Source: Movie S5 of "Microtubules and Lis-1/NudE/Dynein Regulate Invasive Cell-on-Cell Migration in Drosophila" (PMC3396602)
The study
Border cells are a group of about 8 cells that arise from the anterior follicular epithelium of an egg chamber and move as a cluster between the giant germ-line nurse cells toward the oocyte. The authors use live imaging, drugs, mutants and RNAi to ask what microtubules and their regulators do in this process.

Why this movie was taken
It is the control for the early stage 9 period, for comparison with knock-down clusters. Genotype slbo-Gal4, UAS-10xGFP/+, no drug. One confocal section through the middle of the cluster is shown. Top panel: GFP in green (border cells) with the membrane dye FM4-64 in red; overlap looks yellow. Bottom panel: GFP alone in white. Polar cells, the two interior cells of the cluster, have less bright GFP, and nuclei have very little. Anterior is left; the oocyte is off the image to the right. Printed clock 0 to 72 min, 37 frames, about 2 min apart. No scale bar.

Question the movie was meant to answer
How do the shape and position of a control border cell cluster, and of its individual cells, change over time at this stage?

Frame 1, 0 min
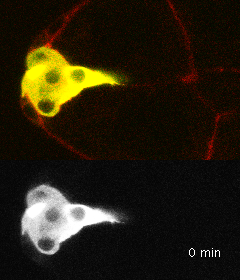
The border cell cluster is poised to leave the anterior follicular epithelium, with one cell already reaching toward the oocyte while the group remains seated at the tip of the egg chamber. The outer border cells normally carry two non-motile polar cells, whose Unpaired signal activates JAK/STAT in their neighbours and, through it, the slbo programme; here slbo-Gal4 drives the GFP. From other work, the receptors PVR and EGFR read oocyte-derived ligands and bias Rac-driven protrusion toward the front, while E-cadherin grips the nurse cells and holds the cluster together. To detach, the cluster must also loosen its ties to the epithelium. This control shows how cell shape and position change with microtubule regulators intact, the baseline for the knock-downs.

At 0 min the cluster's broad rear still abuts the FM4-64-labelled epithelium on both flanks, so it has not detached. The leading cell tapers from its nucleus into a long process that enters the faint membrane seam between two nurse cells, probably its adhesive path. The other cells in this section are rounded or packed together, with no comparable extension, so the cluster is strongly polarized. The dimmer central region around a nucleus is probably a polar cell. One frame cannot show whether the process is growing, pulling or retracting.

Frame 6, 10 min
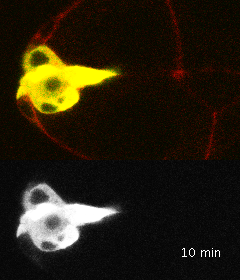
The leading cell appears to hold its grip between the nurse cells without yet pulling the cluster free. Its process stays a single tapering extension in the same seam, reaching farther until 4 min and giving that gain back by 10 min, so its net reach hardly changes but it is no longer growing. Such persistence suggests an adherent protrusion, probably sustained by Rac-driven actin and E-cadherin contact with the nurse cells; microtubules may help maintain it, but they are not visible here. By 8 min the nurse-cell junction ahead sits nearer the cluster, perhaps because the process pulls on it. The leading cell's nucleus leaves the section at the same time, so a slight focus shift could explain both.

Behind it, the cells rearrange while the group stays put. From 2 min a strongly GFP-positive border cell rounds out beside the base of the process, with no second long protrusion. One flank cell draws to a corner against the epithelium, then rounds again by 10 min, while the rear cell keeps a pointed tail wedged beside a GFP-negative neighbour. These shapes suggest lingering adhesion under tension, so detachment is probably what limits progress.

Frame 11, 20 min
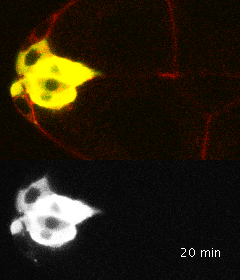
The leading cell is drawing its process back instead of towing the cluster out, so the stability I inferred at 10 min was only temporary. The process shortens steadily until 18 min, its tip losing ground relative to the nurse-cell junction ahead, while the cell body thickens and its nucleus comes back into the section from 14 min. By 18 min the front is a blunt wedge; at 20 min a short, fine point re-enters the same seam, suggesting that guidance survives the collapse. Actomyosin contraction, weakened grip on the nurse cells, or both probably drive the retraction. Some tilt out of the section could contribute, since other nuclei also come and go.

The rear remains tethered. Its pointed tail becomes a bulb on a narrow neck beside the GFP-negative cell, and the flank cell again draws to a corner against the epithelium. Clefts between these cells hint at loosening, but the cluster has not detached.

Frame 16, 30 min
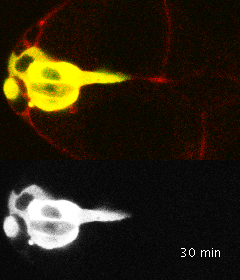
The leading cell has restarted its forward reach, so its retraction was one phase of a probing cycle, not a loss of direction; wild-type clusters are known to extend and withdraw such processes repeatedly before leaving (PMC9519887). By 22 min a narrow process replaces the blunt wedge in the same seam; it then lengthens through 30 min, more slowly late on, and its tip nears the FM4-64-rich nurse-cell junction. The cell's nucleus stays behind in a rounded body, so this is mainly cytoplasm pushed out, probably by renewed Rac-driven actin with fresh E-cadherin grip.

The bright upper cell's nucleus also gains a little ground from 24 min, the first sign of forward movement, while the dim central region hardly moves. The junction itself shifts slightly toward the cluster, so some of the closing gap comes from the nurse cells. The rear bulb is left at the egg-chamber tip: its neck is gone from this section by 24 min and a GFP-negative cell or gap lies between. It may have detached or connect out of plane. The dimmer flank cell remains tethered to the epithelium, and small blebs at the lower rear corner suggest contacts there are yielding. A lens-shaped dim cell, probably polar, is now sandwiched between brighter border cells.

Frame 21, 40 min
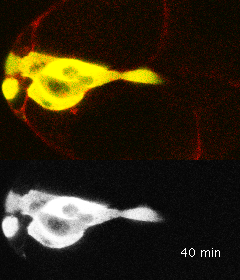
The leading process has probably gripped the nurse-cell junction, and both the junction and the cluster body are being drawn toward each other. The process lengthens through 32 min and jumps forward by 34 min, when its tip meets the FM4-64-rich junction; it nearly stalls until 38 min before edging past. Over these ten minutes the inner end of the nurse-cell wall bends back toward the cluster by nearly half the distance the tip gains, while its outer part stays put. An adherent process pulling on its substrate would do this, although nurse-cell remodelling or a tilt of the section could contribute. The process swells at its far end while still short of the junction, and a neck forms behind the swelling by 36 min and is pinched by 40 min. Nurse cells squeezing the seam or local actomyosin contraction could make the neck; in other border cell clusters active myosin gathers at the base of the front process (PMC6718686).

Behind it, the rounded cells become a forward-pointing wedge, and the upper border cell's nucleus advances relative to the nurse cells, as expected if the process transmits pull. The cluster's lower rear barely moves, so the group is stretching more than translocating. The dim flank cell narrows to a waist but keeps its foot on the epithelium; the rear bulb stays behind.

A second nucleus at the process base by 40 min makes my assignment of the process to the upper cell uncertain.

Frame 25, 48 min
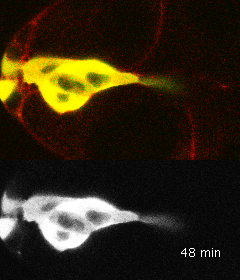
The cluster body is now following its leading process, so stretching has turned into translocation. The lower border cell's rear moves away from the egg-chamber tip, mostly by 46 min, and the nucleus nearest the front advances into the process base. This is probably an anchored protrusion pulling while actomyosin contraction draws up the rear. The dim flank cell's waist thins further by 48 min, leaving only a narrow bridge to its foot in the epithelium; release looks close but is not shown.

The process keeps reaching past the nurse-cell junction, but its far end loses GFP. It is probably thinning, with cytoplasm drawn back toward the body, or tilting out of the section. Its neck stays in the same place through 44 min as the swelling beyond it shrinks. By 46 min the tight spot lies farther forward, exactly where the bent nurse-cell wall meets the process, with strong FM4-64 between the two. Squeezing by the nurse cells at their meeting point is therefore a good explanation for this second neck, though local contraction of the process could add to it.

Two nuclei side by side within the dim central region from 46 min strengthen its identification as the polar-cell pair, carried inside the moving border cells.

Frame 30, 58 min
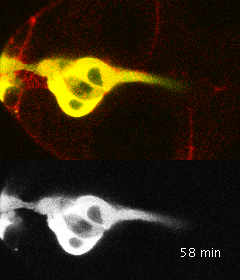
The cluster is gathering itself up behind an anchored process, with its rear cells catching up while the leading front nearly holds its place. Relative to the nurse cells, the lower border cell advances mainly by 54 min and then stalls, while the polar region is carried forward over the same interval. The front border-cell nucleus gains little, so the lower cell and polar pair close up behind it and the body becomes rounder. Border cells are probably shifting around the polar core as actomyosin shortens the cluster.

The wedge at the process base draws back into the body by 56–58 min, leaving a long, slender process in the same seam. Its neck disappears, while the tip barely advances. GFP refills the far part only briefly at 56 min and is mostly gone again by 58 min, so cytoplasm may have surged forward for a moment, or the thin process dipped into the section and out again.

The release I thought close at 48 min has not come: the dim flank cell's body moves forward, and its bridge is drawn into a longer, thinner tether to the epithelium. This remaining adhesion probably resists the pull.

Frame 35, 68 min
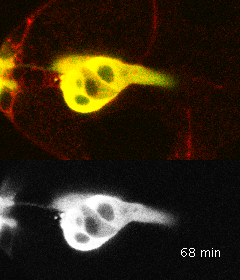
The cluster is moving off the epithelium, its body catching up with the leading process while the rear attachment is reduced to a retraction fibre. From 60 min the dim flank cell's body moves steadily away from the egg-chamber tip, drawing its tether from a narrow neck by 60 min into a long, hair-thin strand that still reaches the epithelium at 68 min. Its rear edge turns ragged, and GFP-positive specks lie just behind the cluster, probably membrane torn off at yielding contacts. Cell-cell adhesion there is probably being lost piecemeal.

The border-cell nuclei and polar region also advance relative to the nurse cells. The process tip holds its place, so the process becomes short and broad because the body moves up behind it: a wide shoulder at its base by 62 min spreads forward until 68 min. GFP in the far part of the process rises over the same minutes, so cytoplasm or a second cell is probably entering the seam, although better focus on the process could add to the brightening. With the tip not advancing, forward pulling and rear contraction probably both contribute.

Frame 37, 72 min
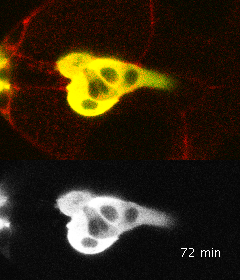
The cluster appears to have let go of the epithelium. The tether is fainter at 70 min, while the flank cell still tapers into it. By 72 min no continuous strand remains and this cell has rounded into a lobe with a small ragged nub, as expected when tension is released. The section may also have shifted, but rounding makes breakage or reabsorption more likely than a hidden tether. FM4-64-labelled membranes run from the epithelium to the cluster's rear, so nurse cells have probably met behind it.

Relative to the nurse cells, the rear advances clearly while the process tip gains little, so the cluster is still catching up with its anchored front.

A nucleus sharpens at the process base, inside a dimmer cell separated from the brighter upper border cell. The process now belongs to this front cell, not the upper one, as suspected at 40 min; whether it always did remains unclear.

In this control, reach, retraction and renewed grip preceded rear release, with the polar pair carried inside.

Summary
Border cells leave the epithelium by combining forward grip with rear release. One cell reaches between the nurse cells, probably through guided Rac-driven actin and E-cadherin adhesion, while contraction brings up followers around the polar cells. Here a seated cluster with a long front process (0–10 min) drew it back to a blunt wedge by 18 min. A process re-extended in the same seam from 20–22 min, met the nurse-cell junction at 34 min and passed it by 40 min. As it did so the junction was displaced toward the cluster, as pulling on the nurse cells would produce. The group first stretched; its lower rear moved clearly by 46 min, and the body rounded up behind a nearly stationary tip by 58 min. A dim rear cell stayed attached to the epithelium by a thinning tether until about 70 min. By 72 min no continuous tether was visible in this section and the cell had rounded up, so the cluster appears detached. Force, adhesion and microtubules were not imaged directly.

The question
The control cluster changes from a seated, front-pointed group into an elongated, tethered one, then a more compact, apparently free one. The process lengthens slightly (to 4 min), shortens (to 18 min), lengthens past the junction (20–40 min), becomes slender (58 min), then short and broad (72 min) as the body catches up with a tip that holds its place from about 56 min. Position changes later: the front nucleus gains ground from 24 min, but the rear advances mainly after 40 min. The lower cell stays beneath the polar region and is carried along with it, the dim cell trails, and a nucleus occupies the process base by 72 min. The movie answers clearly for overall shape and position, but only partly for individual cells: one section cannot follow about eight cells, and distances lack a scale.

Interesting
1. GFP-positive cells or fragments remain at the egg-chamber tip after separation (40–72 min). They could be slbo-expressing cells that never joined, or border-cell pieces torn away. Other controls of this genotype (Movies S2 and S7) also show GFP in anterior epithelial cells outside the cluster, which favours the first for at least some of them. Retention is fairly certain; origin is not. Photoconverting single cells early, with full z-stacks, would trace them.

2. The nurse-cell junction shifts toward the cluster (mostly 22–40 min) while the outer part of the same wall stays put, and by 46 min the process is pinched where that wall meets it. Traction by the process, then squeezing by the nurse cells, would explain both; tilting or chamber growth could contribute, since a smaller junction shift also occurs in the rotating control (Movie S7), without a sustained long process over most of that time. Confidence is high for the displacement, low for the cause. Volume imaging with a tension sensor, then cutting the process with a laser to see whether the wall springs back, would separate these.

3. A nucleus sits at the process base by 72 min, as the process becomes broad. The nucleus might help hold the seam open for followers, or simply be pulled into it. The position is clear; a causal role is speculative. A nuclear-envelope marker with nurse-cell membranes, plus lamin knock-down in border cells, would test whether nuclear entry precedes and supports widening.

